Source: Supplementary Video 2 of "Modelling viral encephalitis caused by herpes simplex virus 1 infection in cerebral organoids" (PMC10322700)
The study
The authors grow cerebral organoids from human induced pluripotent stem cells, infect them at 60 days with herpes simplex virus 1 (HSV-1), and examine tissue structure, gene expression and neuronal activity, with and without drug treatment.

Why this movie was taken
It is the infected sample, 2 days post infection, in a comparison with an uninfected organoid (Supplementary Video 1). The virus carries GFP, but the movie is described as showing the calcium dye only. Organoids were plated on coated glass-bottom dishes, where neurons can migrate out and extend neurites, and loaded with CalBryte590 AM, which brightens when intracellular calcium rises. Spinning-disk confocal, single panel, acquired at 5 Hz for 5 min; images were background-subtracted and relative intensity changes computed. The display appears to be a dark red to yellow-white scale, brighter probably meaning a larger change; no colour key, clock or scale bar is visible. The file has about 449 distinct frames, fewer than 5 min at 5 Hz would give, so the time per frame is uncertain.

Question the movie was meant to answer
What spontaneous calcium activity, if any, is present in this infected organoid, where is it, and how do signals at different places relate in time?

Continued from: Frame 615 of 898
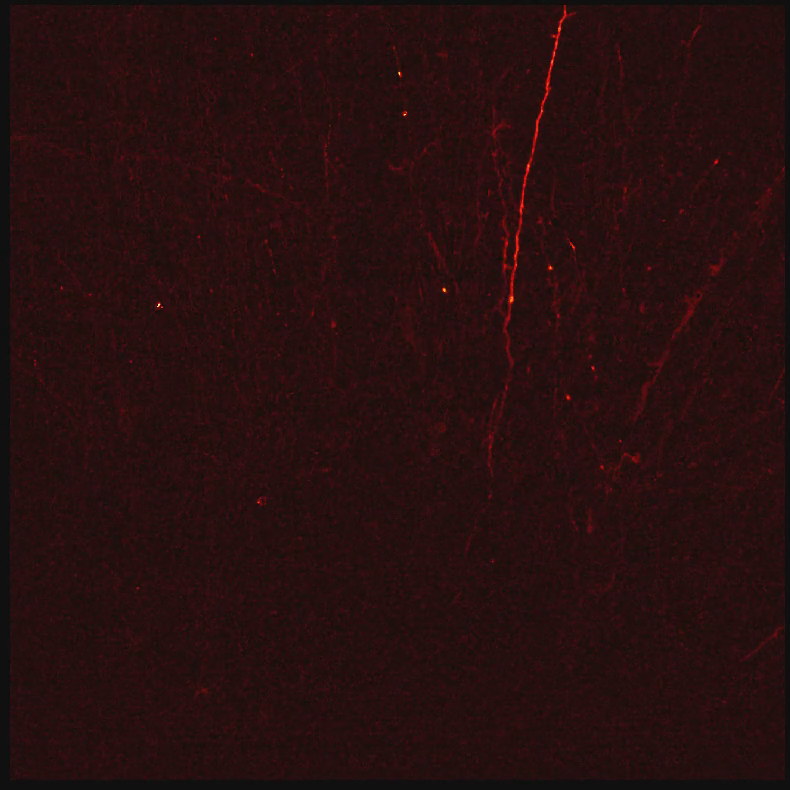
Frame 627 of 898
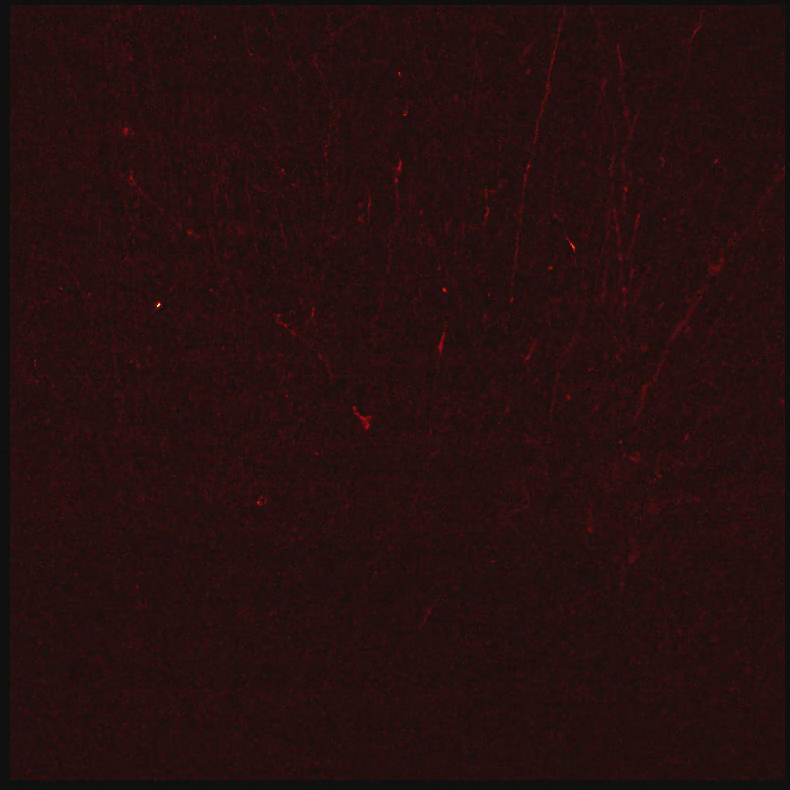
The straight neurite clears the calcium from its second flare gradually, within roughly 1–4 seconds given the uncertain timing, so extrusion still works in this infected axon-like process. The stretch beyond the swelling drops out first, as expected if it started with less calcium, and the swelling dims with the shaft rather than lingering. The wavy process beside it fades sooner.

During this clearance, the forked soma fires again with its broken oblique line of neurite segments. A knobbed upright process with a thin stretch running toward that soma rises and fades over the same views, as it did in the cell's earlier flares, so all three are probably one neuron with two neurites. The nodular process farther across also brightens, so a few sites overlap, through shared input or chance, but most cells stay quiet.

As these fade, a short spindle-like profile rises on its own. Several spots near the beaded neurites dim progressively, more like clearing calcium than random particle flicker, which softens my last doubt about varicosities.

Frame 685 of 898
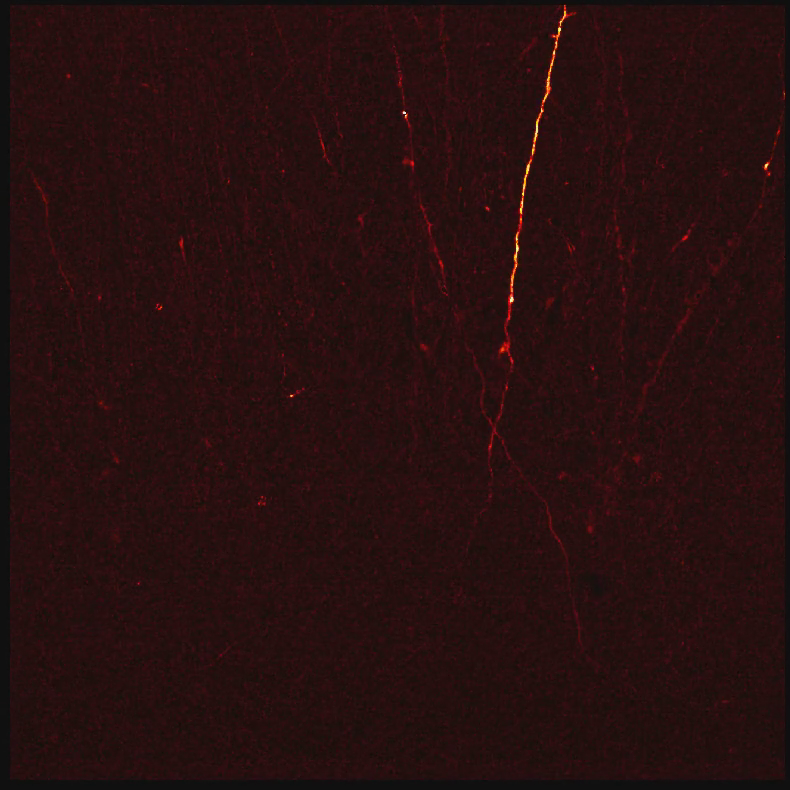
The infected outgrowth passes through another near-quiet spell, in which the wavy process lights while the straight neurite beside it stays dark, so it can fire on its own. The straight neurite then fires three times, each before the last has fully cleared: the second comes about 1–3 seconds after the first and the third about 3–9 seconds later. The flares grow in turn, and the third is about as strong as this neurite's first flare of the recording. Longer spike bursts adding to residual calcium would explain that. Weaker signal reaches past the swelling and beyond the crossing, so the swelling does not block conduction; the process beyond is probably thinner or admits less calcium.

An oblique neurite converging on the straight one lights as its second rise develops, but not with the first or third, so the two are not reliably coupled. A compact profile just past the swelling peaks while the shaft is dim, suggesting a separate cell or local store release rather than a varicosity. The crossing beaded neurite lights patchily, then again during the last flare, while the beaded neurite at the margin is already fading. Activity clusters after the lull, but peaks stay staggered.

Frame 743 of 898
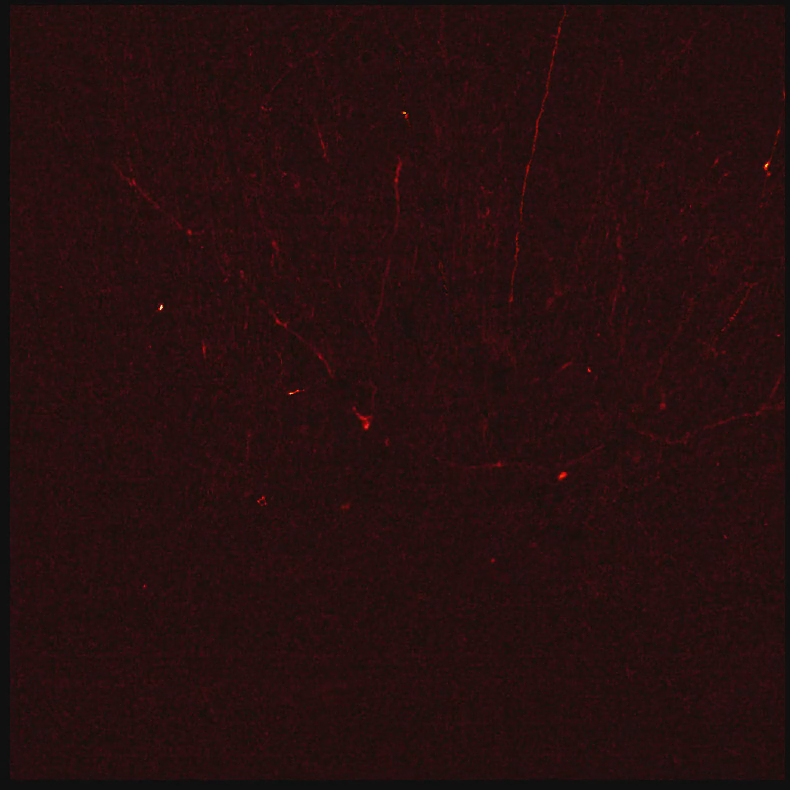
The infected outgrowth keeps passing activity between sites rather than bursting. The straight neurite loses much of its calcium early, the stretch beyond the swelling first, but its shaft then plateaus and is still slightly raised at the end, roughly 6–19 seconds on. Three flares in quick succession had loaded it, so buffers and mitochondria handing calcium back slowly could explain the tail, as could continued low-rate spiking.

The crossing beaded neurite drops near baseline, then relights continuously past the crossing twice in succession while the straight one shows no new flare, so their earlier overlap was not reliable coupling. The compact pair near its path rises abruptly, stays high with a second, smaller peak, then fades. A process running beside the pair appears later, nearly disappears while the pair is still bright, and returns as the pair dims, arguing against a simple soma-and-neurite unit. The beaded marginal neurite flares again.

Finally, the forked soma, its broken oblique line and its upright process light together again. This repeat strengthens the case that they are one neuron, though a connected chain remains possible.

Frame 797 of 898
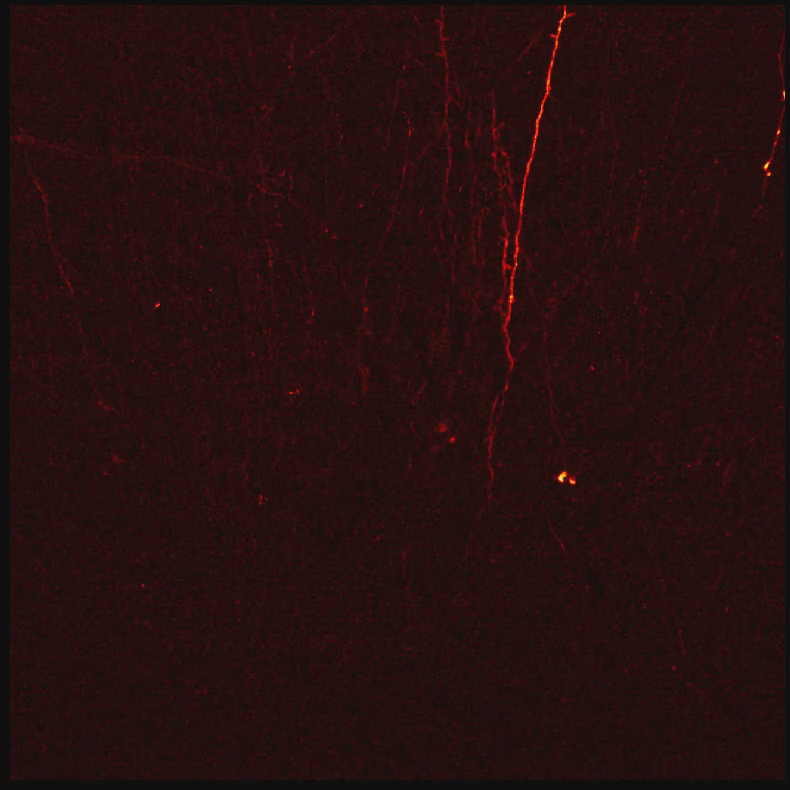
The straight neurite finishes clearing, rests near baseline for several seconds, then fires again, so this infected axon-like process still resets between bursts. Signal continues past the swelling and around the bends toward a far end, more support for conduction through it. The wavy process beside it lights too, but it is already bright while the straight neurite is only beginning to rise. The straight neurite therefore did not recruit it; shared input or chance is more likely.

The beaded marginal neurite flares first, then the wavy process and a compact pair beyond the straight neurite's far end, all within about a second or two of the straight neurite's rise, a closer overlap than most. Yet the pair had already flared and faded on its own while the straight neurite was dark, and a diffuse soma-like patch and another upper neurite rose earlier. This is partial coincidence rather than a network burst.

Before the flare, the forked soma and its oblique line fade together, again as one neuron would. A beaded process crossing a roughly horizontal neurite appears only briefly.

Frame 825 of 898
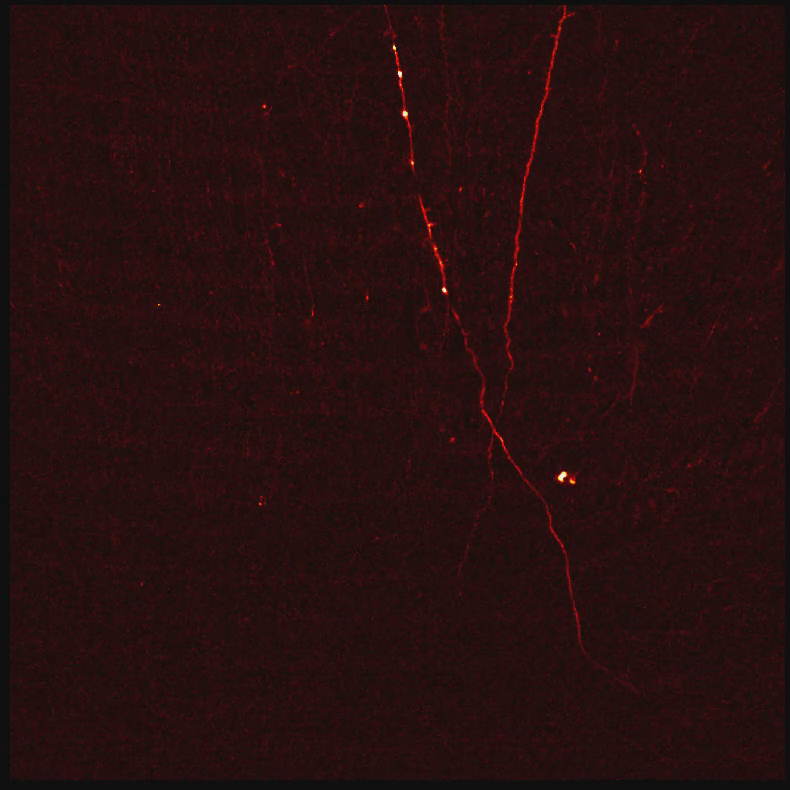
The infected outgrowth still sustains repeated long-distance calcium signalling: the straight neurite dims, then recovers within about 0.5–2 seconds on the uncertain clock, before fading again. A second spike burst arriving before clearance finished would explain this. The wavy process fades while the straight one is still strong and does not visibly join the weaker second flare, so the two are not coupled one-for-one.

The beaded neurite that crosses it then rises weakly along most of its length, both before and beyond the crossing, and strengthens with its varicosities brightest. The gain over a few views fits a spike train adding calcium faster than it is cleared; its direction is not resolved. It climbs as the straight neurite declines, again a stagger rather than a shared burst.

The compact pair beside its distal path fades, then rises again with the straight neurite's recovery but keeps climbing while that declines. This looks more like independent bursting or oscillatory store release than steady coupling.

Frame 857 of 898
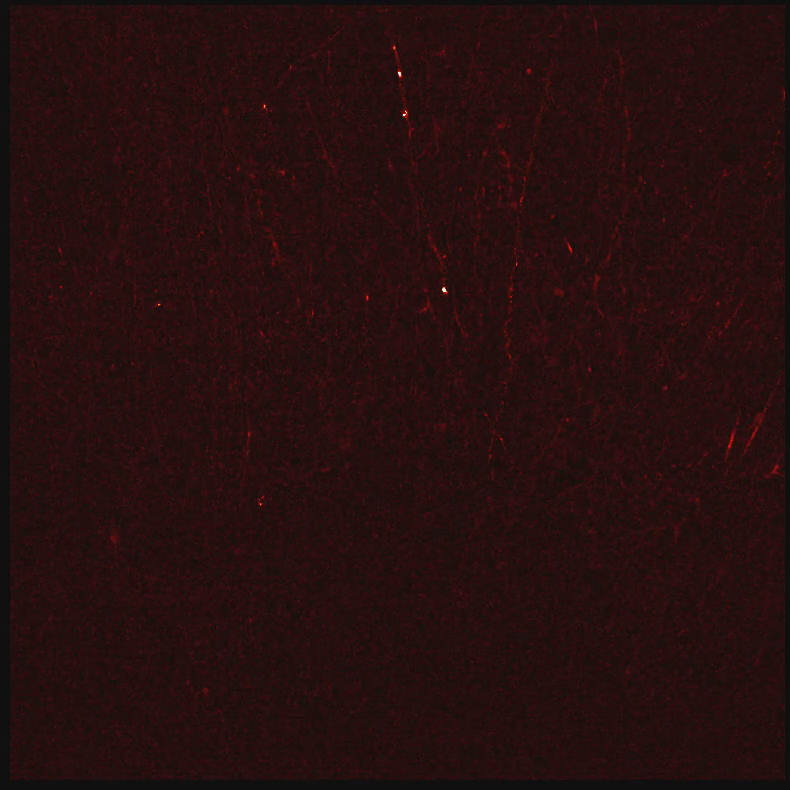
The beaded neurite climbs to its strongest signal yet, lit continuously through the crossing to a far bend, before the infected outgrowth sinks into another near-quiet spell, over roughly 3–11 seconds on the uncertain clock. It then loses signal first from its far end and thin shaft while a few varicosities stay intense, as when spiking stops and calcium clears more slowly where more entered. The straight neurite nearly reaches baseline, then fires again as the beaded one fades, with weak signal past the crossing, before clearing too. Its independent relighting is more evidence that the two are separately driven axons.

The compact pair fades steadily and does not recover with this flare, supporting independent bursting or store release. The beaded marginal neurite flares abruptly around the beaded neurite's peak, while the pair is dimming and before the straight neurite relights, so its earlier shared flare with the pair probably was chance or an occasional common input.

Two short parallel profiles near the margin instead build over several views and stay raised. That fits slow store release, perhaps in glial processes, or sustained firing in neurite segments.

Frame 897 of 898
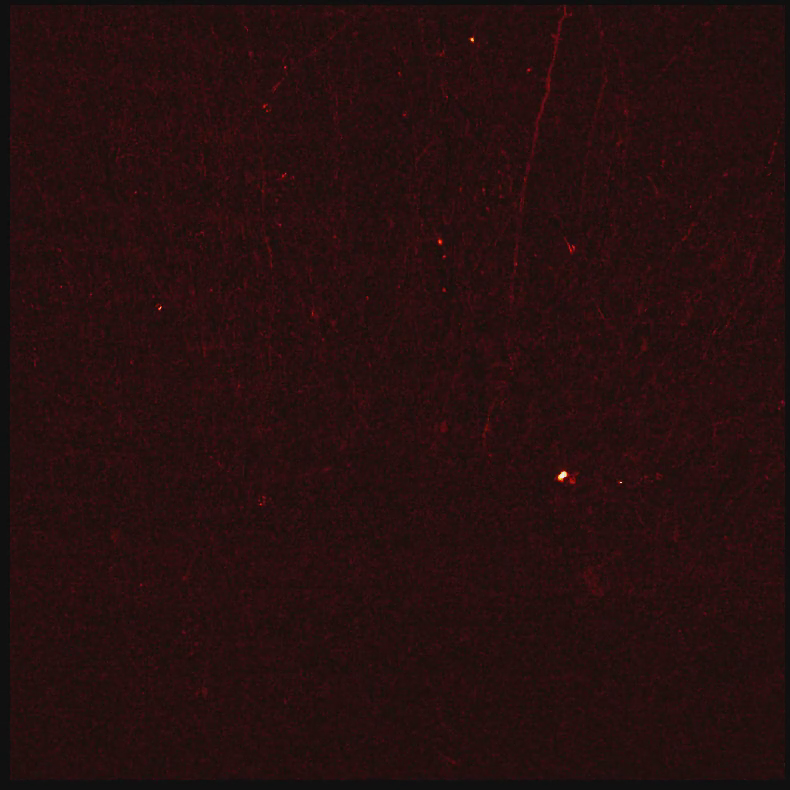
To the end of the recording, the infected outgrowth still raises calcium in separate cells and neurites, without a network-wide burst. The beaded neurite relights weakly past the crossing, then the straight one flares alongside the forked soma with its oblique line and upright process. That is a close overlap, perhaps from common input, but other neurites light later, and the straight one begins to relight after they fade. Its flare here is the weakest of a declining run of four, so its spike bursts may be shortening, although the moving baseline of the relative signal could contribute.

The upright process lights with the forked soma in all of that cell's flares, so it belongs to the same probable neuron. A small tapered profile beside that soma instead peaks later and has no matching flare before, so it is probably a separate cell. The compact pair rises, dips, then climbs highest after the shared flare has gone, again suggesting independent bursting or store release. The beaded neurite's lingering varicosities finally dim, supporting slow calcium clearance over debris for most of them.

Activity therefore survives as repeated, reversible, mostly staggered signals.

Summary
Human neurons and probably glia, grown out from an HSV-1-infected organoid, raise calcium through spiking or store release, and CalBryte590 reports this. Frame times are approximate: the file spans about 90 s if its distinct frames run at 5 Hz, or 300 s if thinned from the full recording.

At the start most cells were near baseline. By frame 49 (about 5 or 16 s) an oblique neurite lit along its length with a soma-like profile at its end; the two flared together five times (49, 171, 315, 391, 581). A forked soma fired with the same two processes seven times (57, 151, 333, 463, 623, 745, 869). A beaded neurite flared repeatedly from the first frames to frame 861. A straight neurite, dark until about frame 453, then flared ten times and was relighting at the end. A compact pair of cell-sized profiles cycled from frames 107–265 and 325–375, then again after about 700. Lulls fell near frames 407, 527 and 641. Neurites usually cleared within seconds, often last at varicosities, probably as pumps and exchangers removed calcium.

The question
Spontaneous activity is clearly present: whole neurites (49, 389, 459), somata (333, 745), the compact pair (355, 713) and slower, possibly glial cells (121, 365) all raise calcium. It is concentrated among the neurites, while much of the rest, perhaps with few cells, stays quiet. Most signals are staggered. Groups overlap at 313, 797 and 869, but members also fire alone, and no frame shows more than about 6% of the field active. The uninfected movie differs sharply: ten field-wide waves recur every 76–112 file frames (about 8–11 or 25–37 s), each engaging roughly 50–70% of the field, and distant active sites correlate at about 0.56 against 0.04 here. This infected culture therefore keeps local firing but lacks the rhythmic, coordinated activity of its control. In other work, HSV-1 abolished synchronous firing in human iPSC-derived cortical neurons by 24 hours, through removal of voltage-gated channels driven by the viral protein pUL56, and nearly stopped activity by 48 hours (PMC13644772). One culture of each kind, with fewer visible neurites in the infected one and no GFP displayed, cannot show that infection is the cause or which cells are infected; surviving neurons here may be uninfected.

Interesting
1. The straight neurite's signal weakens beyond one swelling in every flare, with the far stretch at roughly 20–40% of the shaft in weak and strong flares alike. That favours a change in calibre or channel density over conduction failure that only strong bursts overcome. Confidence is moderate for the pattern, low for the cause. Voltage imaging on both sides, then GFP and cytoskeletal staining, would help.

2. The compact pair rises and falls in near lockstep (correlation 0.89), cycling largely independently of nearby neurites (129, 241, 355, 713, 825, 891). It could be a bursting neuron, coupled cells or a store-release oscillator. Confidence is high that it recurs, low on identity. Tetrodotoxin, then store depletion, would separate spiking from store release; marker staining would identify the cells.

3. Varicosities hold calcium after their shafts clear (455, 857): about 26 file frames after the beaded neurite's largest peak, one varicosity kept about 70% of its signal and the shaft about 13%. Display saturation may exaggerate this. Normal boutons could do it, as could infection-swollen beads with slow extrusion. Confidence is moderate for the lag, low for a viral effect. Comparing decay times in GFP-positive, GFP-negative and uninfected neurites, with synaptic staining, would test it.

